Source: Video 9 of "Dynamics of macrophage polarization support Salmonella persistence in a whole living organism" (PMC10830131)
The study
The authors inject Salmonella Typhimurium into the hindbrain ventricle of living zebrafish embryos 2 days after fertilisation, and follow macrophages and bacteria by live imaging at early and late times after infection.

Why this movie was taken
It is the 4 days post-injection (4 dpi) part of a macrophage tracking experiment at the injection site. Left panel: larva injected with PBS (control). Right panel: larva injected with Salmonella carrying the far-red protein E2Crimson; no separate bacterial colour is described for this movie. Red: macrophages, labelled with mCherry under the mfap4 promoter (the caption says Tg(mfap4:mCherry-F); the main text describes a mosaic mfap4:Gal4/UAS:nfsB-mCherry line for tracking). Coloured lines, including some red ones, are manually made tracks of individual macrophages; not every cell is tracked. Anaesthetised larvae, spinning-disk confocal, maximum projections, one image every 2 min for about 2 h. The printed clock says "min" but reads as hours:minutes (00:00 to 01:58). Scale bar 30 µm.

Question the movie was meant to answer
How are macrophages distributed and how do they move at 4 dpi in a Salmonella-injected larva compared with a PBS-injected one?

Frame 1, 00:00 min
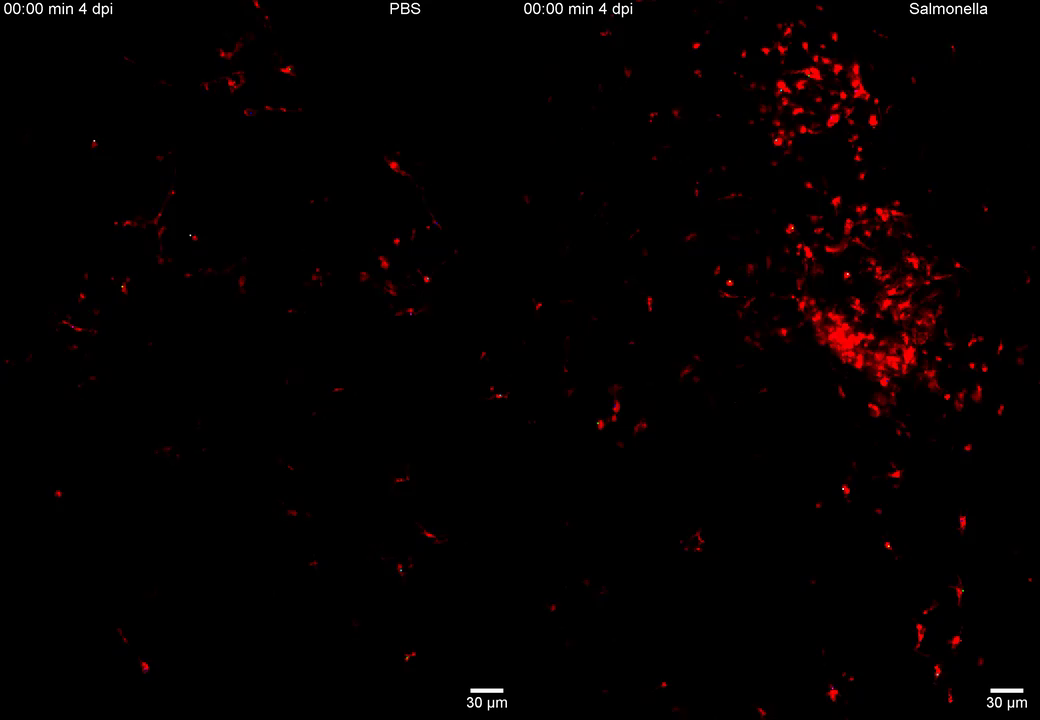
Macrophages carry mCherry under the mfap4 promoter here, so the signal reports the phagocytes themselves and bacteria cannot be separately identified. In zebrafish larvae, macrophages patrol tissue by extending and retracting protrusions, and some settle in the brain as microglia. When microbes enter the hindbrain ventricle, chemoattractants and cytokines draw in more macrophages, which engulf the bacteria. Salmonella can survive inside them, so a persistent infection could keep recruiting or holding cells days later. Tracking will test whether macrophages at 4 dpi still roam or have become confined.

In the PBS larva, the macrophages are in a surveillance-like state: few, well separated, and several stretched into thin, branched processes, with no focus of accumulation. In the Salmonella larva, they are massed in two neighbouring groups, one of mostly discrete, compact cells and a larger one whose densest edge is so packed that cell outlines merge, partly because the projection stacks depths. Scattered macrophages lie outside. This clustering fits sustained recruitment or retention around persisting bacteria or damaged tissue, though local proliferation could contribute. If labelling is mosaic, the visible cells may undercount the population, and differences in labelling could affect the comparison. One still cannot show who is moving.

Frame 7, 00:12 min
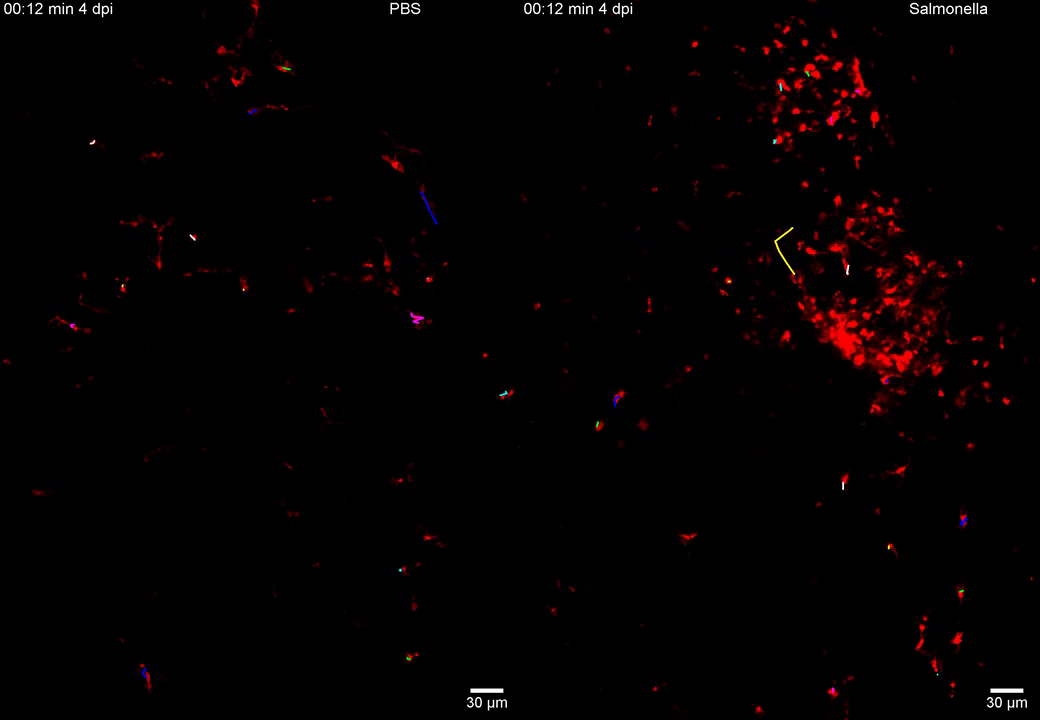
Most tracked macrophages in both larvae hold their ground over these 12 minutes, moving less than about a cell length, so the infected clusters keep their overall layout while individual cells shift within them.

The clearest exception in the Salmonella larva is a macrophage on the flank of the larger cluster. It steps outward, turns sharply, then runs back along the margin toward the densest region, covering roughly 55 µm in all. Macrophages there can therefore still migrate fast, and its turn could reflect a local chemoattractant cue or tissue guidance, though one path cannot separate these from random roaming.

In the PBS larva, one macrophage travels about 30 µm along a fairly straight path, while another zigzags with little net displacement, probably probing its surroundings.

Low displacement is thus not unique to infection. Retention inside the packed core remains untested, because few cells there are tracked and their overlap hides exchange.

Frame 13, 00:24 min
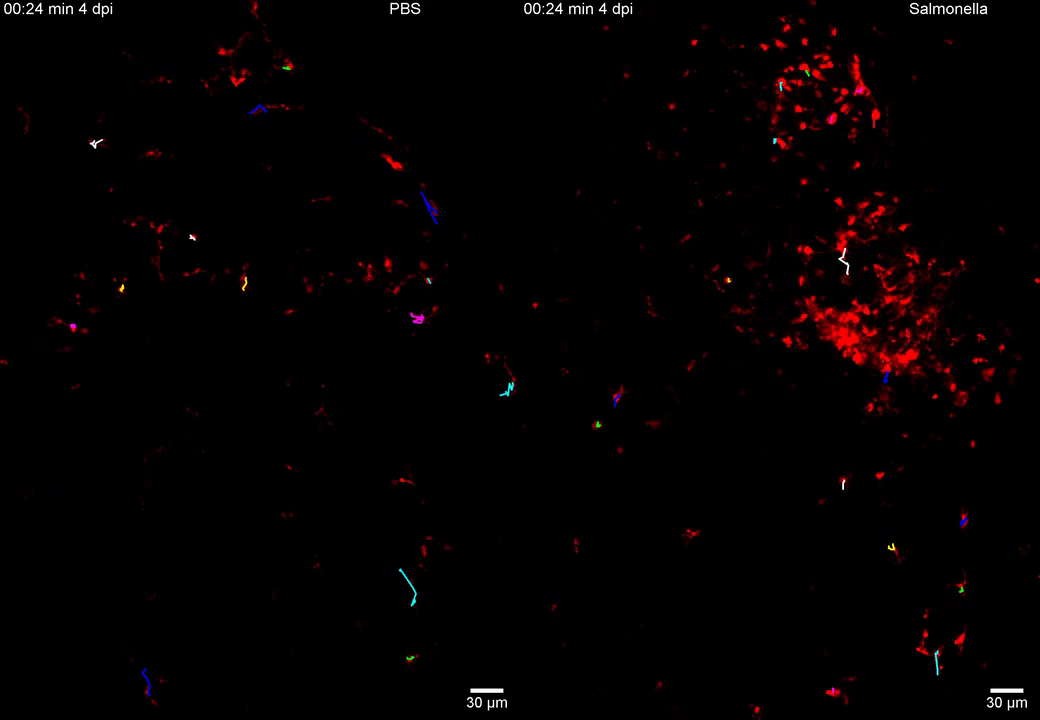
Macrophages in both larvae mostly stay local, and the few that travel do so in short bursts separated by pauses. This fits cells that anchor and probe, then briefly polarise and crawl.

In the PBS larva, a previously still macrophage covers roughly 35 µm, much of it in one 2-min step, then nearly stops. The earlier straight-moving cell doubles back along its path, as patrolling along a tissue boundary would produce.

In the Salmonella larva, the fast flank macrophage turns outward again at 00:14, weakening my reading of attraction toward the core. Its track then ends, which is not evidence of death. Inside the larger cluster, a tracked macrophage crosses about 25 µm of sparser space, and another well outside the clusters moves about 20 µm by 00:18, so motility persists in both places. Tracked cells in the other cluster barely move. The dense edge persists but is thinning: it has lost roughly a quarter of its bright area since 00:00, mainly on its outer side, while the cluster's sparser part keeps its signal. Cells there may be spreading, moving deeper or leaving, or the focus may be drifting; uniform bleaching would have dimmed both.

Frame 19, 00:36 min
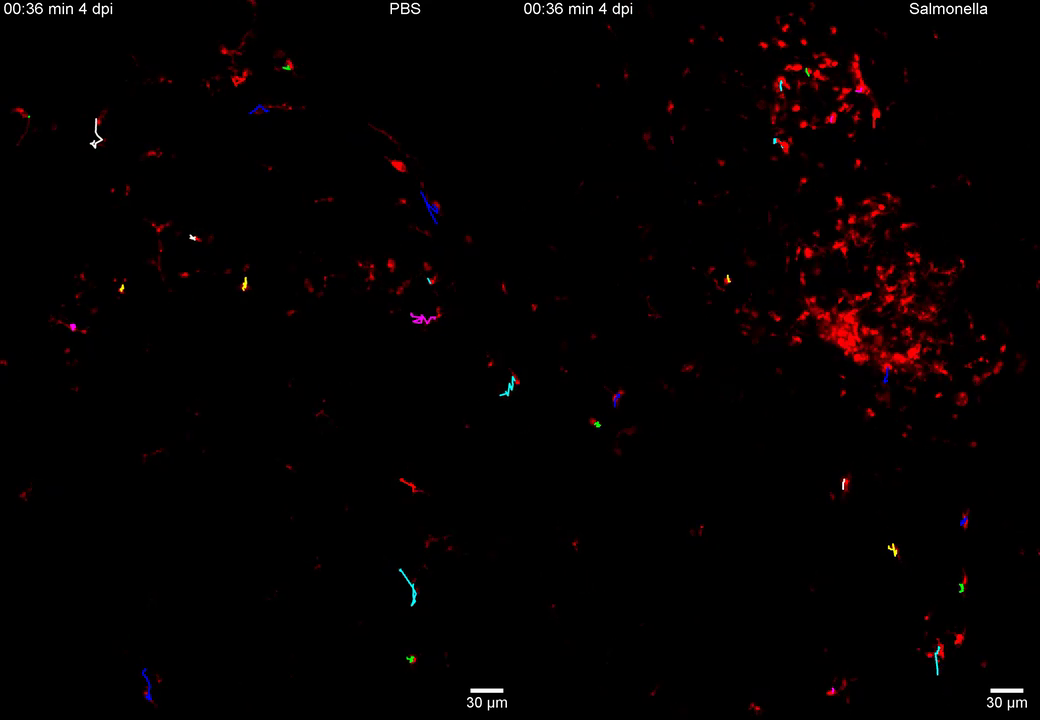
Macrophages in both larvae spend this interval mostly holding position. The clearest relocation is in the PBS larva, where a cell that had been zigzagging on the spot abruptly moves about 20 µm, mainly in the last 2 minutes. Such a switch suggests a macrophage that probes, then stabilises one leading edge and crawls. A second PBS macrophage continues its back-and-forth path with a small net advance, roughly 10 µm. Roaming in the control thus remains intermittent.

In the Salmonella larva, tracked macrophages in the smaller group and outside the clusters make only small steps. The macrophage that crossed the larger cluster loses its track after 00:26, near closely packed neighbours, so its fate there is unknown. The dense edge neither disperses nor clearly grows. A stable aggregate fits retention by adhesion, crowding or a persisting local cue, but balanced entry and exit would look the same. Because the tracked PBS cells also pause, low displacement alone cannot be credited to infection; the sharper contrast is still where macrophages accumulate.

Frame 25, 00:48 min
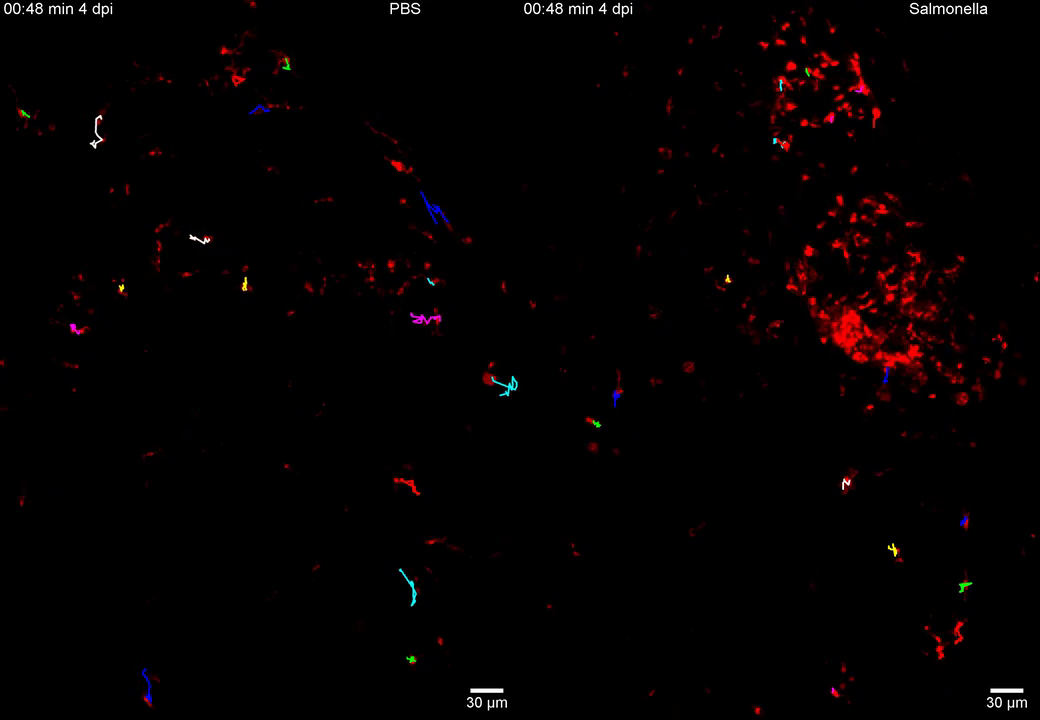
The macrophages of the Salmonella larva hold their aggregate together but appear to rearrange inside it. The dense edge of the larger cluster becomes more compact and sharply bounded, and from about 00:40 macrophages next to it line up more clearly as a curved rim around a sparser region. Cells may be drawing together by adhesion, or settling along a tissue or lesion boundary. A small shift in focal depth could also sharpen this rim, and without tracks in the core I cannot tell whether cells entered. Tracked macrophages in the smaller group barely move, while those outside the clusters mostly probe locally.

The PBS macrophages again supply the clearest relocations. One cell loops locally, then moves about 15 µm by 00:44 and nearly stops; another advances about 15 µm early on, and the cell that had doubled back along its line now moves off about 20 µm, mostly near the end. This supports intermittent surveillance, with brief polarised crawling between pauses. Cluster retention remains plausible, but sparse tracking there prevents a fair speed comparison.

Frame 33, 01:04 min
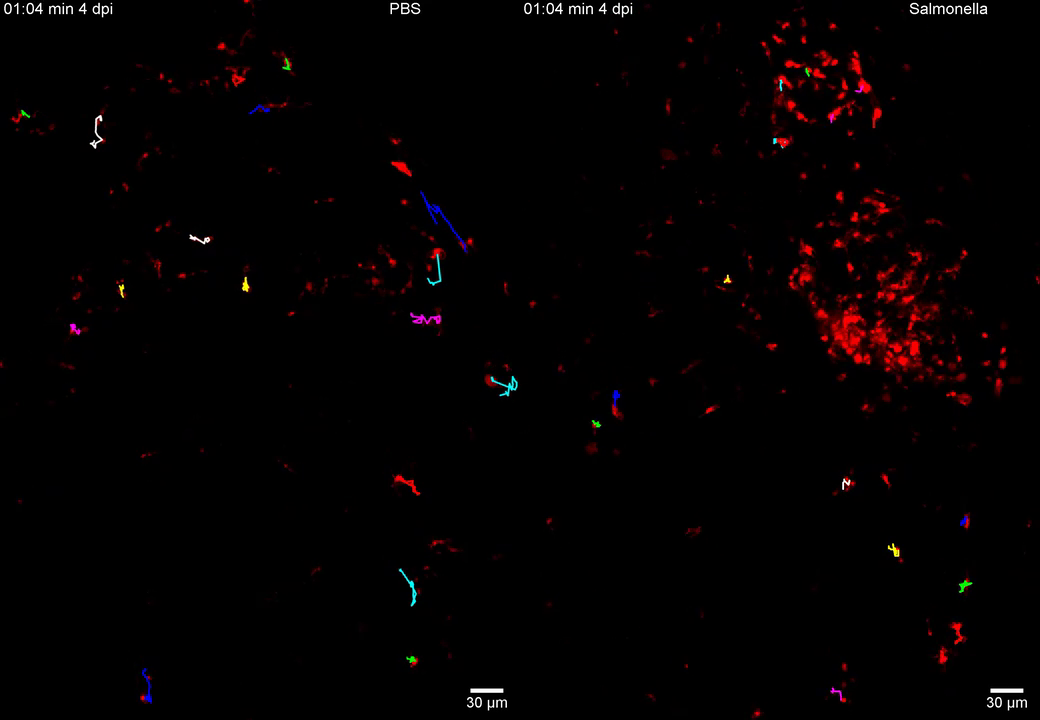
The macrophages packed along the dense edge of the larger cluster loosen during this interval while staying in the cluster. The nearly continuous mass at 00:48 breaks, from about 00:56, into separate rounded cell bodies with dark gaps. Contacts are probably being remodelled, although a focal shift could contribute. The tight packing was thus transient, though the rim around the sparser region partly persists. No macrophages visibly stream outward, so retention still fits, but cell exchange remains unresolved. The tracked cell just outside this edge loses its track after 00:50, so its fate is unknown. Tracked cells in the smaller group barely move.

In the PBS larva, the macrophage that had doubled back advances roughly 30 µm, mostly by 01:00, then slows. A stretched one throws out a forked process by 00:52 and withdraws it by 00:56. A nearly stationary macrophage makes the most telling move: a ring about 10 µm wide appears beside it at 01:00, and its signal shifts into the ringed body by 01:04, some 25 µm away. In other zebrafish larvae, brain macrophages engulf dying neurons in phagosomes at the tips of long extensions (PMC9674339). This ring is probably a similar engulfment, but the cargo is unlabelled and two neighbouring cells could be involved.

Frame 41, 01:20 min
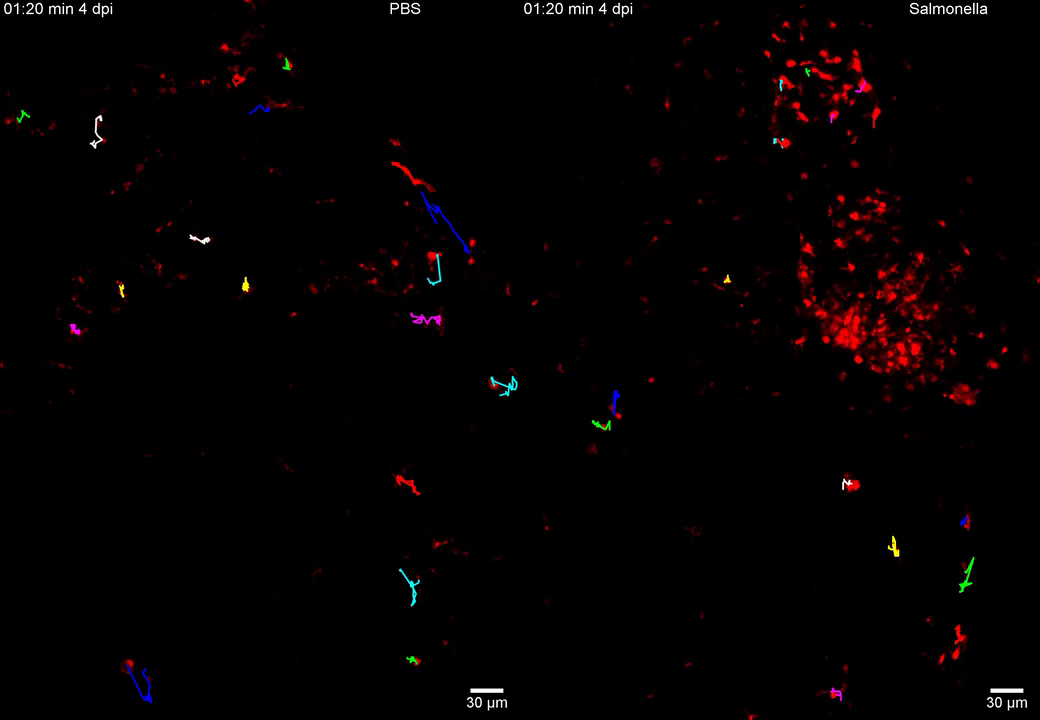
Macrophages in the Salmonella larva keep their aggregate while reshaping its borders. At the outer margin of the larger cluster, a large rounded macrophage and smaller neighbours draw together by about 01:14 into a clump roughly 25 µm across that persists to 01:20. Several cells are probably gathering there, though one spreading cell or a focal shift could contribute. On the opposite flank, the rim beside the sparse region thins into a slender chain, while the dense core stays in place. Outside the clusters, one macrophage stretches and shifts about 15-20 µm by 01:10; its drawn track overshoots to a point where no cell lies. Most tracked cells in the smaller group barely move.

In the PBS larva, the macrophage that had withdrawn its forked process extends a new one of about 20-25 µm between 01:14 and 01:20, so its retraction was reversible, as expected of a cell probing tissue. Another sends out a thin process from about 01:10, moves its body along it by 01:18, some 30-35 µm in all, and ends curled around a dark round space about 13 µm wide. It may be engulfing something, perhaps a dying cell, but no cargo is labelled. The PBS cell that had advanced earlier now pauses.

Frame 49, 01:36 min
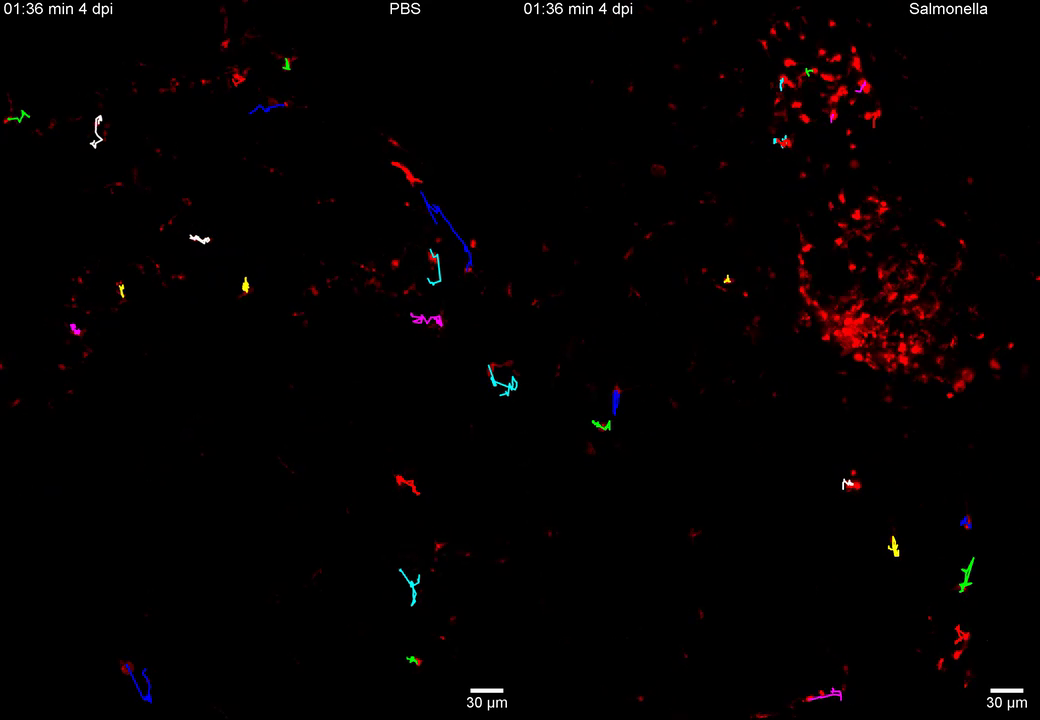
Macrophages in the Salmonella larva keep their aggregate while its margins keep remodelling. The clump at the outer edge of the larger cluster spreads by 01:22, rounds up again, and by 01:36 lies as two looser bodies. The consolidation I noted was therefore reversible, fitting either a few cells in changing contact or one reshaping cell. Next to the dense core, rounded cells give way to a looser mesh of thinner shapes, probably cells extending processes, though a focal shift could contribute. The core and curved rim persist, without visible dispersal.

Away from the clusters, one tracked macrophage crawls protrusion first. It pushes out a short process by 01:22 and most of its leading part follows about 20 µm by 01:26. It then sends a second process about 25 µm ahead by 01:30, but the body gains only about 5 µm more by 01:36. Another retraces a path of roughly 20 µm, while tracked cells in the smaller group barely move.

In the PBS larva, a few macrophages take steps of about 10-20 µm, including the cell that had paused, and the one with the long process pulls part of it back. Infection thus still differs more clearly in accumulation than in the ability to move.

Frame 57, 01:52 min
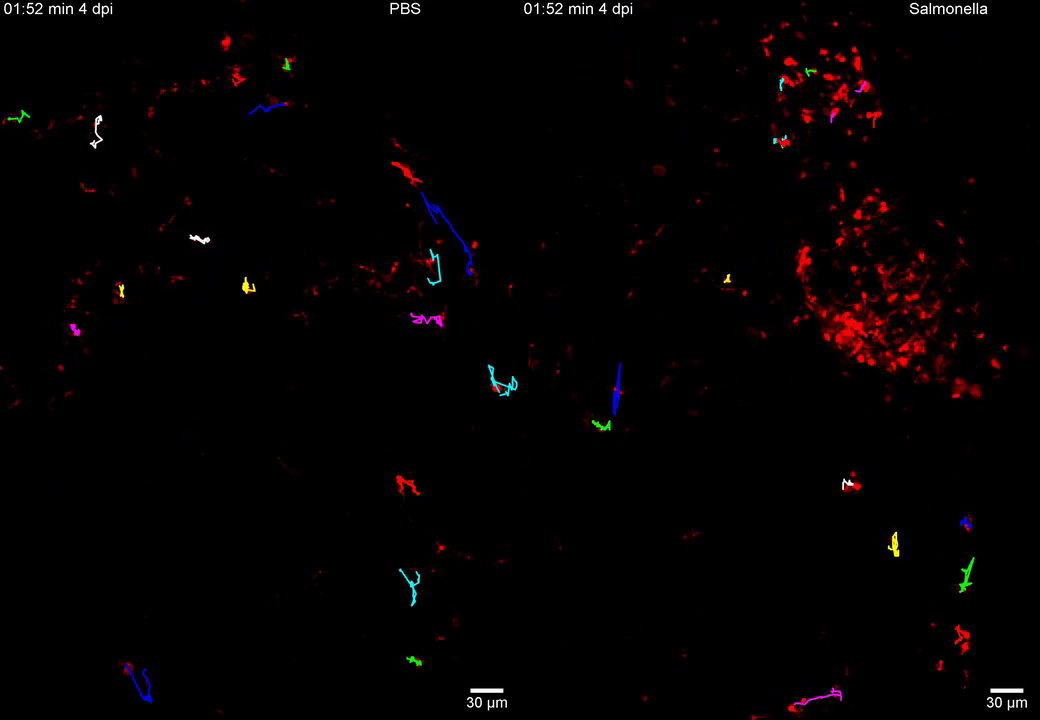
The macrophages of the Salmonella larva keep reorganising within a lasting aggregate. Along the curved rim, the slender chain gathers into a thick, elongated body by 01:44, separated from the dense core by a gap; thin links bridge much of that gap again by 01:52. Cells are probably bunching along the rim and remaking contacts, though one cell stretching or a focal shift could contribute. This tempers my view that the rim is simply thinning. The two loose bodies at the outer margin come together again, so that contact is still changeable.

Outside the clusters, the macrophage that led with a process now moves its body another 15-20 µm into the ground that process had reached by 01:30, as expected if the extension anchors ahead and the body is pulled after it. The cell that had retraced its path stays in place: its drawn track jumps about 25 µm out and back by 01:44, but no macrophage lies at the far point, so this is probably a tracking slip rather than a fast excursion.

In the PBS larva, the looping macrophage turns back about 20 µm, while most others pause. Both larvae thus retain motile cells; sustained accumulation remains the clearest difference, with turnover in the core still unknown.

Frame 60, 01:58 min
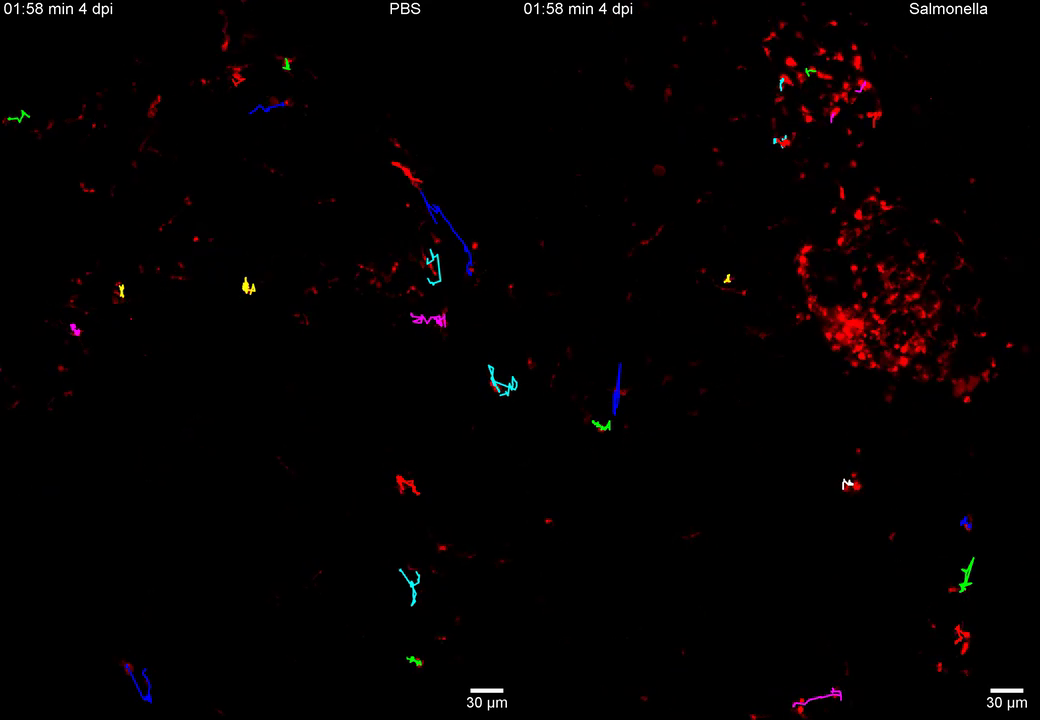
The macrophages of the Salmonella larva are still massed in two groups that change internally without dispersing. In the larger group, the dense core and curved rim remain linked, but the core now has only about half the bright area it had at 00:00, a larger loss than in the smaller group or the cluster's sparse interior. Spreading, loss or deeper movement of cells could explain this, as could focal drift added to bleaching. The outer clump first rounds up around 01:54, with a small rounded body at its edge, then reaches outward by 01:58, again suggesting cells remodelling their contacts. From 01:56, small macrophage-like bodies appear between this group and the tracked pair beyond it, and far from the clusters; whether they crawled or came into focus is unclear.

Control macrophages remain dispersed and mostly make steps of a few micrometres, while one untracked cell stretches out. Three tracks vanish at 01:58, two in the control, but this does not show cell loss: a faint cell lies where the infected larva's missing track had been.

The movie therefore supports lasting accumulation alongside retained motility. Retention, perhaps around persisting bacteria or damage, is plausible, but balanced turnover is not excluded, and one larva per condition with sparse tracks in the core cannot establish that infection slows macrophages.

